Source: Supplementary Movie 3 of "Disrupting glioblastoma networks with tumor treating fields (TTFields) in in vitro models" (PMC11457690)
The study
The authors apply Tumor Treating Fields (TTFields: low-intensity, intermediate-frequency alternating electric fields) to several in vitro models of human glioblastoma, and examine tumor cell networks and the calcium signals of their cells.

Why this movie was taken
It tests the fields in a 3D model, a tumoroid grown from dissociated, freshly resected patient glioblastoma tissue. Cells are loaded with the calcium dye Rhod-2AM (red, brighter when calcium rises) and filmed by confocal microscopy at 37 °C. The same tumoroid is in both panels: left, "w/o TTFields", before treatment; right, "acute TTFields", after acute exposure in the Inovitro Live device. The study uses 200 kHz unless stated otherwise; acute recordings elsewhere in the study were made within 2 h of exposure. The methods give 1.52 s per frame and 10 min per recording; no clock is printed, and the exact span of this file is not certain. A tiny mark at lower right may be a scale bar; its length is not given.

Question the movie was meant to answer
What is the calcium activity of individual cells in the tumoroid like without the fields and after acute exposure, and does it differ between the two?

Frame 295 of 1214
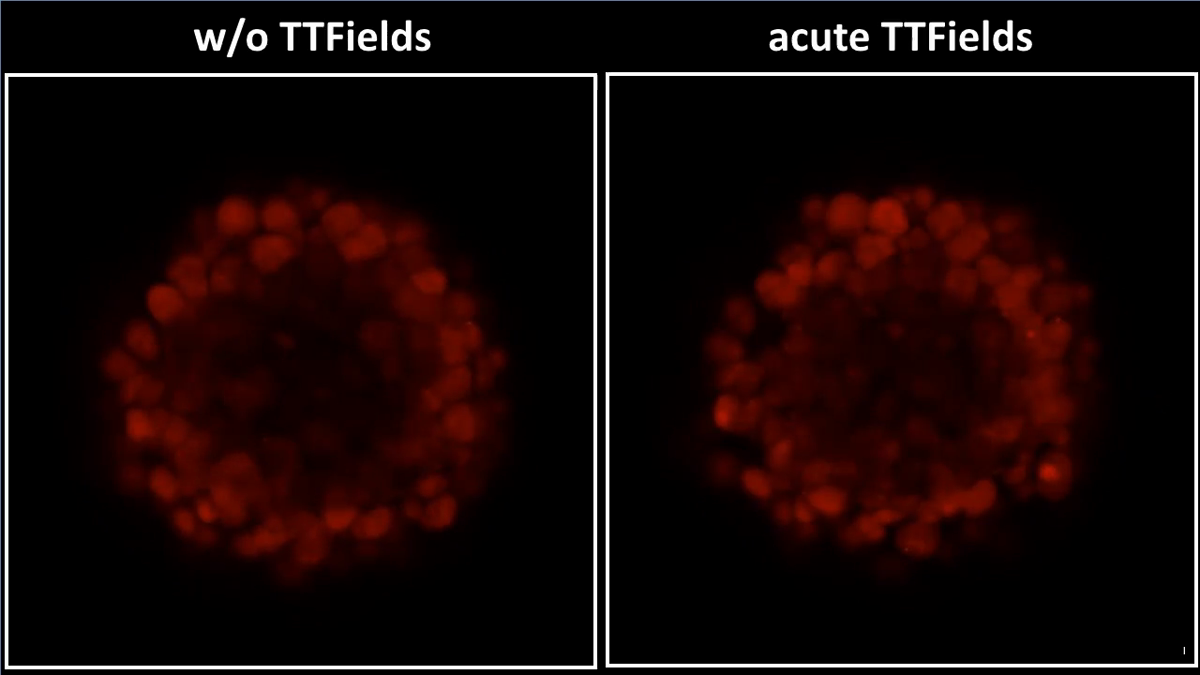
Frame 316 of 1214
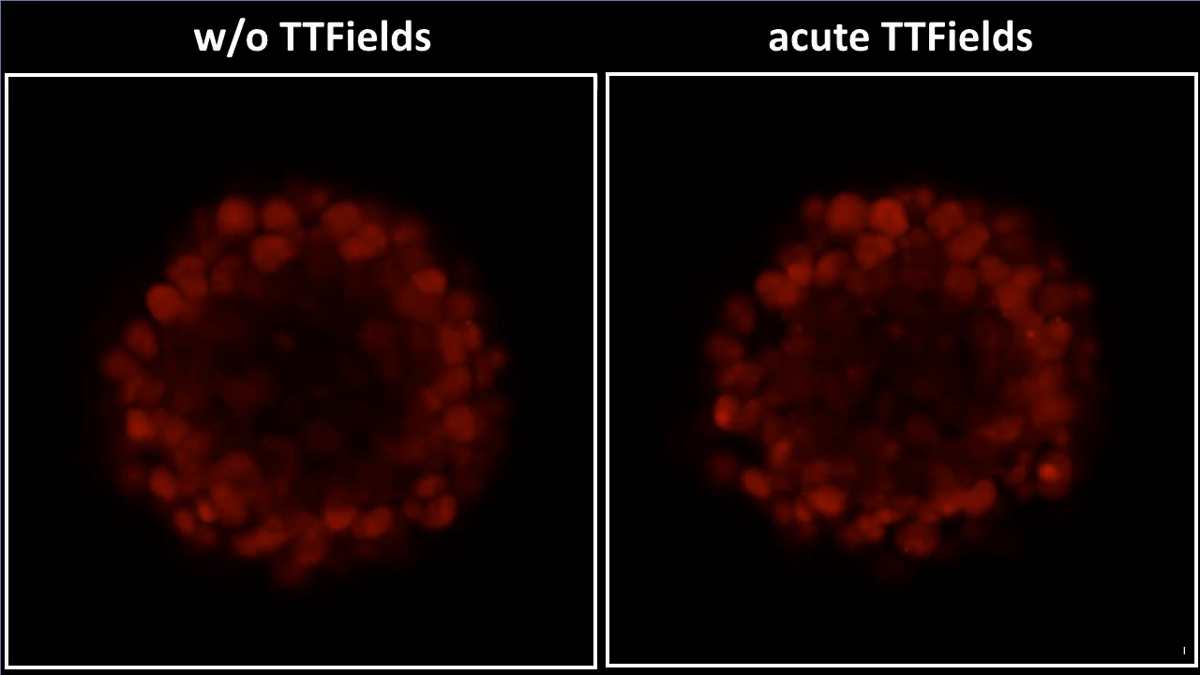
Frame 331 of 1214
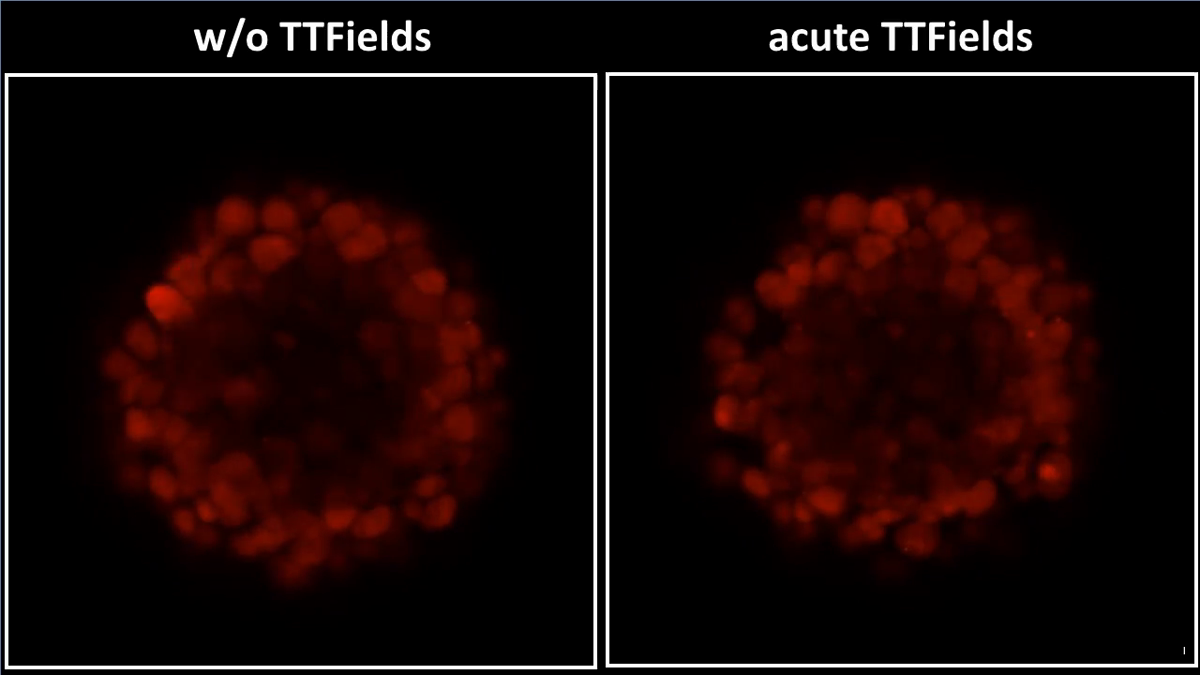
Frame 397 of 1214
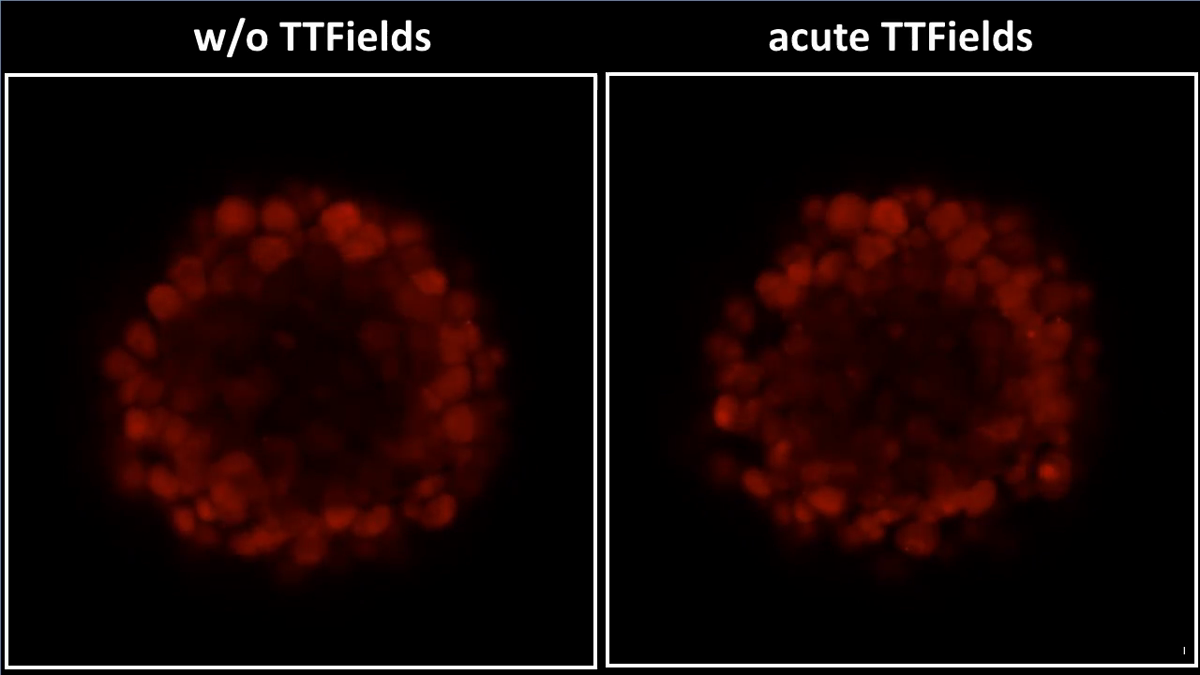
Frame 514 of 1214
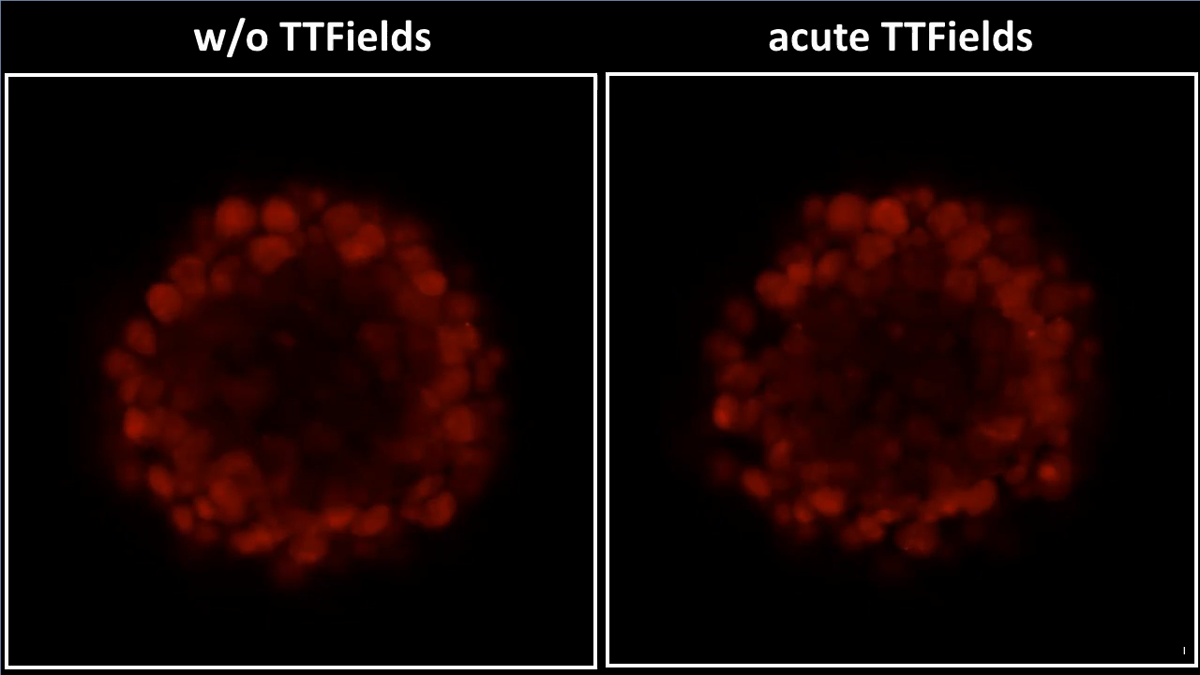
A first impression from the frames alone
The one rhythmic site after exposure may be newly arisen, not spared. Seen: after exposure one patch fires seven times, 82 to 95 s apart by the notes, while nearly all other cells stay flat. My notes called it spared, but they record no such rhythm at the matching place before exposure. There they record occasional right-flank transients and one abrupt patch event near frame 1012. If the two planes match, exposure or elapsed time could have unmasked or started an oscillator while silencing others. Inference: uncoupling from neighbours can let a small group run at its own period, and local injury or ATP could also start one. A different focal plane remains a strong alternative.

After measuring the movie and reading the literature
Surviving tumoroid pulser had begun before treatment
In one patient-derived brain-tumour ball, the small cell group that pulsed about every 89 s after electric-field exposure had been nearly silent for most of the untreated recording, but had already fired twice, 94 s apart, before any field was applied.

This is one site in one tumoroid, filmed once before and once after exposure, with no sham. Whether the field, elapsed time or something else drives the rhythm cannot be tested here.

After exposure a small group at the lower-right inner rim pulses seven times, every 88.6 s on average (SD 5.1 s). Its rhythm far exceeds that of any of the other 52 regions measured. Large transients elsewhere become rare: about 10 of 53 regions are active, against 43 of 47 before. At a lower threshold, however, 34 of 53 still show activity. One other spot may pulse weakly about every 41 s, near a 40 s pulser seen before exposure, but its regularity is within background.

Was the rhythm new? The first reader recalled one earlier event there. There are two. The same wedge-shaped site is almost silent for about 450 s, then pulses at 460 s and 553.5 s (frames 871 and 1012), 93.6 s apart, inside the later range. The first matches the shape of the later pulses better than any of 80 control times (0.87; control maximum 0.70). The second (0.62) beats controls only when the position is fixed from the first. The early pulses are as large as the later ones relative to baseline, so the site was in the imaged plane. It therefore was not rhythmic throughout and then spared, and its activity did not first appear after exposure.

I favour a site recruited late in the baseline that continued or resumed afterwards (about 0.6). Only 9 of 166 baseline intervals fall in the matching window, and overall baseline activity was rising, 42 to 71 to 97 events per 200 s. Against this: one interval is not a rhythm; so late an onset is rare, 2 of 47 regions including this one; the early pulses are sharper; and nearby tissue brightened with the second. Two chance transients, followed by a truly new rhythm, remain possible, as does stabilisation by the field of a site already starting.

The source paper's Fig 4d already plots this tumoroid: about two transients at the matching cell before and about seven in two adjoining cells after. The text read does not discuss the site. Its Fig 3 shows periodic cells persisting after acute exposure in flat cultures, and rhythmic glioma cells are well known. What is left as new is the timing alone: the two baseline pulses come at the very end, at the later interval. Longer baselines, sham exposure and cell-by-cell registration would decide it.

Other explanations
1. Exposure started, unmasked or stabilised the rhythm (first reader). For: 2 versus 7 pulses; neighbours quieter; acute TTFields cause lasting calcium entry in two glioblastoma lines (PMC6356873). Against: firing begins about 140 s before the untreated recording ends; no sham. As sole origin about 0.1; as stabiliser of a site already starting about 0.12, not excluded.
2. Chance: two unrelated or neighbour-driven transients before, true rhythm only after. For: one interval, the footprint weakness of the second pulse, different pulse width, partial coincidence at 553.5 s. Against: 0.87 footprint at 460 s; 9/166 intervals. About 0.2 (overlaps rival 1: this would leave the rhythm new after exposure).
3. Different focal plane. For: planes are not identical (nearby bright rim cell about 40 px away or absent; local offsets vary by region). Against: wedge and large pulses visible before. About 0.1.
4. Spared, rhythmic throughout. Against: about 450 s near-silence. Under 0.05.
5. Movie artefact. Against: post-exposure drift under 0.7 px; compression jumps near frames 475, 775, 877 and 1075 do not match the seven peaks. Note that the 877 jump falls near the first pre-exposure pulse, but that pulse rises over several frames before 871. Under 0.03.

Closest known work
PMC11457690 (source, opened): nearest. Fig 4d gives about 2 and 7 transients at this site; periodic cells persist after acute exposure in 2D. Left as new: the timing, i.e. both baseline pulses fall in the last 140 s, one interval apart that matches the later rhythm.
PMC11269341 (review, opened in part): pacemaker-like, KCa3.1-dependent rhythmic glioma cells, citing Hausmann et al. Nature 2023 (original not opened; not found in search). Same kind of rhythm; no field exposure in the passages read.
PMC6356873 (opened in part): acute TTFields cause lasting Cav-dependent calcium rise in T98G and U251; not a single-site rhythm.
PMC10847113 (opened in part): network connectivity and calcium epochs; no periodic-cell onset in the passages found.
PMC8517141 (abstract only): coupling and oscillation frequency in a smooth-muscle model.
In 7 searches no paper following an identified tumoroid oscillator through exposure was found.

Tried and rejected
Earlier wording that late onset is common: withdrawn; onset after 400 s with 2 or more events is 2 of 47. 
First footprint null used a smaller search than the test; redone fairly, and the second event then fails unless the offset is fixed in advance. 
Claim that sites keep their period across exposure, from a second site (217,305) at about 40 s in both panels: not kept, since its autocorrelation is within background. 
Mapping other regular baseline pulsers to the post panel: no survival rate claimed; top (348,169) and upper-left (181,195) gave no events in the area searched, other hits were dim or at large offsets. 
A baseline trace misplaced outside the tumoroid is unused. Absolute brightness not compared, display scaling unknown.

